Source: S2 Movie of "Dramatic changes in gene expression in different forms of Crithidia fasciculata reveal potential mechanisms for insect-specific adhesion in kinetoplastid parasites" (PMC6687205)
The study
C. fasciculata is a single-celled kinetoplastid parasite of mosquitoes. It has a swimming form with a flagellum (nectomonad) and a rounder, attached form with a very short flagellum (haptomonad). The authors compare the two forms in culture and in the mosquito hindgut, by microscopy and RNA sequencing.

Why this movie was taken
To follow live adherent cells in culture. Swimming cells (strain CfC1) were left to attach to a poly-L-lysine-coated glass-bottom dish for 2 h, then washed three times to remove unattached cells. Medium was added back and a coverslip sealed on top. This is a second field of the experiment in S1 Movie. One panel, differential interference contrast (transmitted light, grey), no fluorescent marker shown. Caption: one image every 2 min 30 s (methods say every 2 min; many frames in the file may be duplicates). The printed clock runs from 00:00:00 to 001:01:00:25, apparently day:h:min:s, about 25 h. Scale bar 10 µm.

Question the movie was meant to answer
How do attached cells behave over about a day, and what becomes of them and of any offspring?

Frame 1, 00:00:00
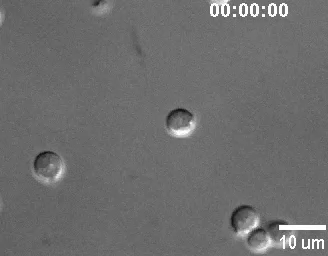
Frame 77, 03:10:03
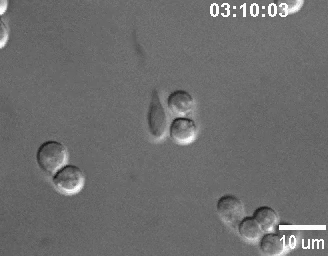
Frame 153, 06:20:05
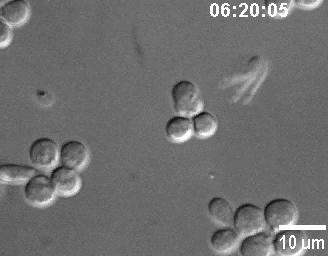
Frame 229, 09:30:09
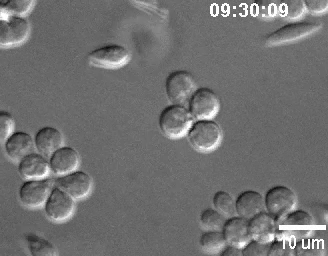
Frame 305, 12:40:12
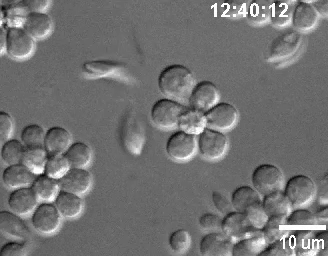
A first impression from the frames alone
Leaving is uneven between clones: the central clone loses no clear offspring for almost 24 h. Frames: the lower-right group loses a newborn by 1 h 25 min and then repeatedly from 10 h. The left rosette loses cells repeatedly from about 15 h. The central clone grows from one founder through about five rounds with no clear loss until about 24 h 40 min, although it is fully in view and isolated for most of that time. Inference: the chance of leaving may be inherited within a lineage (an epigenetic or flagellar state) or set by local conditions. A simple fixed chance per birth would spread losses more evenly. The lower-right group has several founders and touches the field edge, so lineage and place are confounded.

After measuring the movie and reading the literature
Some attached parasite families shed offspring, others don't
In two fields of one Crithidia culture, three of seven attached families followed kept every newborn we could count and two shed many, but seven families are too few to tell chance, late settling or inheritance apart.

No movie here can test inheritance: only seven families are countable, and nothing records a founder's state. What follows is a count, not a mechanism.

The central family really does keep its young. Viewed every 5 minutes it goes from 1 to 2, 4, 6, 7 and about 14 cells: 0 visible losses in 13 births by 16.6 h. After about 17 h cells overlap, so a hidden loss is possible. One daughter of an elongated pair is gone by frame 593, 24 h 40 min.

The comparison within this movie is weak. Both other groups are cut by the edge. The left rosette probably lost a newborn at 9.5-10.5 h, earlier than reported. The lower-right group lost one at frame 35 and two elongated cells near frame 240.

S1 is the better test. Two families lose none in 7 divisions each; they are the paper's Fig 3A. One family stays at 4-8 cells for about 12 h, with about 6 of 17 divisions leaving, and a late arrival loses 3 of 5 and is gone by 15 h. Retention was therefore not special to the central family: at the rate of the other start-attached families, 0 of 13 has chance 0.34.

Are families uneven at all? Across seven, p = 0.016. It falls to 0.063 when sister pairs in one round count once, and to 0.047 without the late arrival, or 0.11 if one leaver there was miscounted. The five families attached from the start show no unevenness (p = 0.22). The shedders also caught my eye by being small. So suggestive, no more.

Both shedders were founded by cells seen moving before they settled, and leave more over their first seven divisions (4/12 against 2/32, p = 0.039), but not over their first three (1/6 against 1/15). A start-attached cell lost a newborn at its first division. Late settling is thus a guess from two families. In one round the two stayers were sisters and the four leavers two sister pairs; luck gives that one time in five.

The paper already says divisions yield two stayers or two leavers, as does a 2024 study. That alone clumps losses, though I saw exceptions. Neither compares families in the passages read; Fig 1D and Fig 3 do not plot it. Family-level detachment is established in Pseudomonas. What remains is a small tally worth repeating with founder settling times logged in many isolated families.

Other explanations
1. One constant chance per division. For: five start-attached families, p = 0.22; collapsed pairs, p = 0.063. Against: seven families uncollapsed, p = 0.016. About 0.4 that nothing beyond chance plus pair clumping is needed.
2. Memory passed through several divisions. For: in S1 left at about 13 h, two stayers out of six cells were sisters and the four leavers were the other two sister pairs; chance 1 in 5. Against: one round; sisters are neighbours of equal age; the same family goes on making both stayers and leavers. About 0.12.
3. Rising tendency with time or crowding of the culture. For: S1 left 1/7 early, about 5/10 later; S3 rosettes all elongate together. Against as sole cause: central has 0/10 at the same hours. Contributes with about 0.5.
4. Isolation alone. Central, S1 left and S1 top were all isolated for hours, with different outcomes. Unlikely, 0.1.
5. Missed losses in central. Count balance argues against before 16.6 h (inner count +/-1); open after that.
6. Edge and multi-founder confounding: real for both S2 comparison groups, so S2 alone cannot support the claim.
Pair rule exceptions: lower-right frame 35 (one leaves, one stays), S2 left (one of the pair), and central at 593 (sister still held at the end).

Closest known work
Nearest: PMC6687205 (source; passages opened): same pair outcomes, no family comparison. PMC11520290 (opened, passages): same species; divisions give two attached or two swimming cells, new swimmers can re-attach, paired settlers typically lose one; no per-family rate in the passages read. PMC7042694 (opened, passages): Pseudomonas families on a surface with division and detachment rates by lineage, family extinction and memory; same question, other organism, far larger counts. Not opened, search openings only: PMC8125057, PMC10195081, PMC11322530. What is left as new: a seven-family tally in Crithidia with suggestive unevenness.

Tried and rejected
My first tally gave S1 right 2/3 and left lower-right out; finer frames give 3/5 and lower-right 1/4 is now included, so a check tests using the old tally are superseded. Late settling as a firm cause: weakened by first-three-division result (p = 0.5). Area as growth measure: masks merge (central about frame 381, S1 top after 281, S1 left after 441), not used for losses; S1 scale assumed 4.6 px/um because bar detection failed. Central counts after about frame 450 rejected for overlap. Late S2 left and late lower-right births not counted. Swimmers touching the central clone at 131, 223, 365, 385 are visitors: the rim is unchanged afterwards.

